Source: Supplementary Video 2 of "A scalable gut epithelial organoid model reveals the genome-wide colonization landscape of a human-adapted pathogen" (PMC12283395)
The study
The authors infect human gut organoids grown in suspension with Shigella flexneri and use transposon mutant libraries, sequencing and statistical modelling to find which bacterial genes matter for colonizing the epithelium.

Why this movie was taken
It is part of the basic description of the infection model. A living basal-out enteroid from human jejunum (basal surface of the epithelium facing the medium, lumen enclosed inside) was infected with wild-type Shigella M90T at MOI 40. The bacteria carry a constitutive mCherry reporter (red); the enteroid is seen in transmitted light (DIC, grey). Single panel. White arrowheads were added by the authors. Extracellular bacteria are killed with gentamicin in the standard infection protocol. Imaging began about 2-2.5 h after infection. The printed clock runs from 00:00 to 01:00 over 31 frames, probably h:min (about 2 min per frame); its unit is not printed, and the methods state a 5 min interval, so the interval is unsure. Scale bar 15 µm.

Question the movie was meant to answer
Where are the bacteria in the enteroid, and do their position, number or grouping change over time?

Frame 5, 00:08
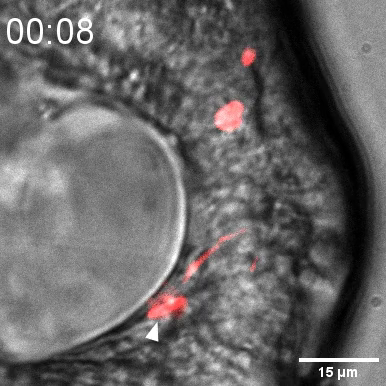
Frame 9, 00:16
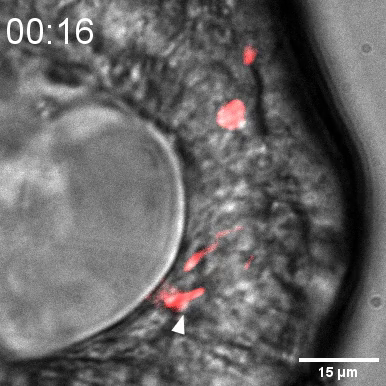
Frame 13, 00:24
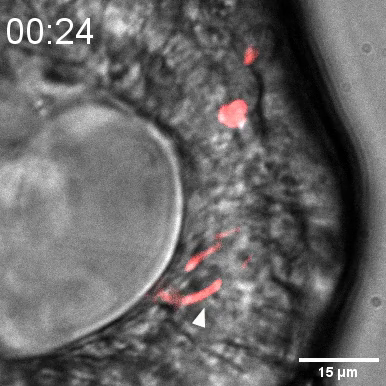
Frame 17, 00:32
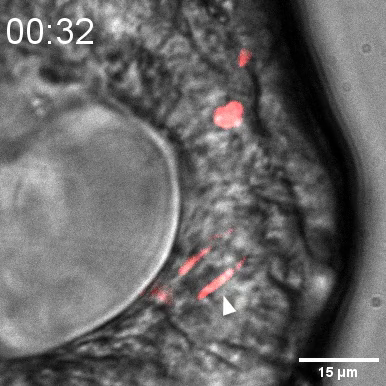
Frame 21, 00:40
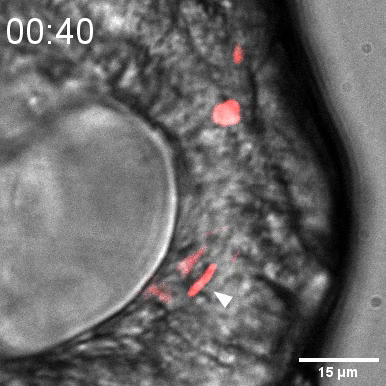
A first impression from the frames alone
A compact bacterial body detaches from an apical cluster and travels in steps into the wall, leaving a remnant behind. Frames: the group stays by the lumen until about 00:10, extends a projection by 00:12-00:16, then a body about 7.5-8 µm long pulls free and moves away from the lumen with pauses. A faint, grainy mCherry remnant stays on the apical side. Neighbouring foci hold position, so tissue drift does not explain it. Knowledge: Shigella can use IcsA-driven actin motility and usually enters best from the basolateral side. Inference: a subset of a settled cluster becomes mobile and heads back from the apical region toward mid-wall. If the clock is h:min, this is slower than free actin-tail motility in other cells. Intermittent thrust in crowded columnar cytoplasm, or transport by the host cell, could produce it.

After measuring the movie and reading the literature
Bacteria leave a cluster beside the gut lumen
In one infected human gut organoid, a rod-shaped body of Shigella about 8-9 micrometres long pulls out of a bacterial cluster beside the inner cavity over about 16 minutes, slanting more sideways than outward and then shuffling back and forth; the authors themselves marked and reported this event as spread between neighbouring cells.

The tests that would settle cause (icsA mutant, actin or membrane label, z-stack) could not be run, and everything here is one event: one body leaving the one marked cluster in one enteroid.

At the start the marked bacteria form a tight cluster of about 8 by 5 µm beside the lumen. From frame 7 a projection grows out, and between frames 13 and 14 a rod about 9 µm long separates, leaving a dim patch. The tip moves 7.4 µm in about 16 min while three other foci move less than 1 µm. So the detachment is real.

Travel 'in steps into the wall' is not what follows. In frames 14-23 the rod moves forward about 1.6 µm, goes back by frame 18, then forward, back and forward again, while the tissue shifts at most about 0.2 µm between frames 15 and 18. I first read the frame 16-17 jump as contact with a nearby streak; the new measurement shows a real, reversed shift plus contact. A later outward shift is shared with the neighbouring streak. The tip path is oblique and more along the lumen rim than away from it: 4.8 against 6.1 µm with a moving circle, 3.1-3.6 against 6.5-6.8 µm with a fixed one. The 'remnant' was already a halo in frame 1 and fades. About half the visible signal is lost by frame 14 while a control blob is steady, suggesting movement in depth, although edge sharpness does not fall through frame 22.

The best explanation is ordinary actin-driven movement of cytosolic Shigella at an early stage of spread. That is inference. The average, about 0.47 µm/min, is slow and the reversals do not simply fit free tail-driven motion; they would fit a stalled protrusion or host movement, and neither can be tested. Chain growth is too slow given a 60-min generation time.

The source paper already shows the event. Fig. 1b follows the same body at 0, +30 and +60 min and the video legend calls it spread between neighbouring cells. icsA is advantageous in its screen, and the same group reported IcsA-dependent lateral spread in enteroid-derived monolayers (PMC12239579). The movie does not show that a cell boundary was crossed. What remains new is only the direction, speed and reversals of a single body. The other movie cannot test it. Interest is low.

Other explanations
1. Rod already separate, tilting or sliding into focus (about 15%). For: air objectives and no optical sectioning described; half the local signal lost while a control blob is steady. Against: a connected projection with advancing tip, 7.4 µm in plane; edge sharpness not falling through frame 22. Needs a z-stack; cannot be run.
2. Host transport, cytoplasmic flow or cell shape change (about 15%). For: slow, back-and-forth motion; in frames 28-31 rod and neighbour move together; rim moves 3.5-4 µm over the hour. Against: in frames 6-14 three foci move under 1 µm; around frames 15-18 the tissue texture shifts at most about 0.2 µm.
3. Movement inside a membrane protrusion that stalls or retracts (a form of the main explanation). The reversals fit; failed protrusions that retract are known in HT-29 cells. Needs a membrane label; cannot be run.
4. Chain growth pushing out (about 5%). Against: a 60-min generation time gives about 0.1 µm/min for 8 µm, and the rod separates.
5. Threshold, duplicate-frame or drift artefact (under 5%): three thresholds agree, no duplicates.

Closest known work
Nearest: PMC12283395 (opened): the same event, reported as spread between neighbouring IECs. Left over: only its direction, speed and reversals, for one body.
PMC12239579 (opened, passages): same group, time-lapse of human enteroids/colonoids, IcsA-dependent lateral Shigella spread in monolayers; differs in measuring foci and not a rod leaving an apical cluster.
PMC12165337 (opened, passages): single-bacterium tracking every 2 min of protrusion, vacuole and retraction in HT-29 cells; same process at cell level, with membrane markers.
PMC7179946 (opened, passages): 3D time-lapse of actin-based M cell-to-enterocyte spread; cell-line co-culture, apical entry.
PMC4786538, PMC5727416, PMC3728924, PMC6434113 (opened, passages): background; no matching event or speed in the passages read.

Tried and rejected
Sustained stepwise travel after release: not supported in frames 14-23; shifts reverse. My own earlier idea that the frame 16-17 jump was only contact with a streak: rejected. Purely apical-to-basal motion: rejected in the per-frame fit and in all nine fixed-circle fits. DIC texture as cell axis: coherence 0.18-0.31, not relied on. Bleaching for the cluster's signal loss: rejected, upper blob steady to frame 20. Direct frame 1-31 correlation gave an implausible 6.7 µm in one box, so rim and foci were used. Rod tracking in frames 24-28 merged with the neighbour and is not used. Searches found no closer match.

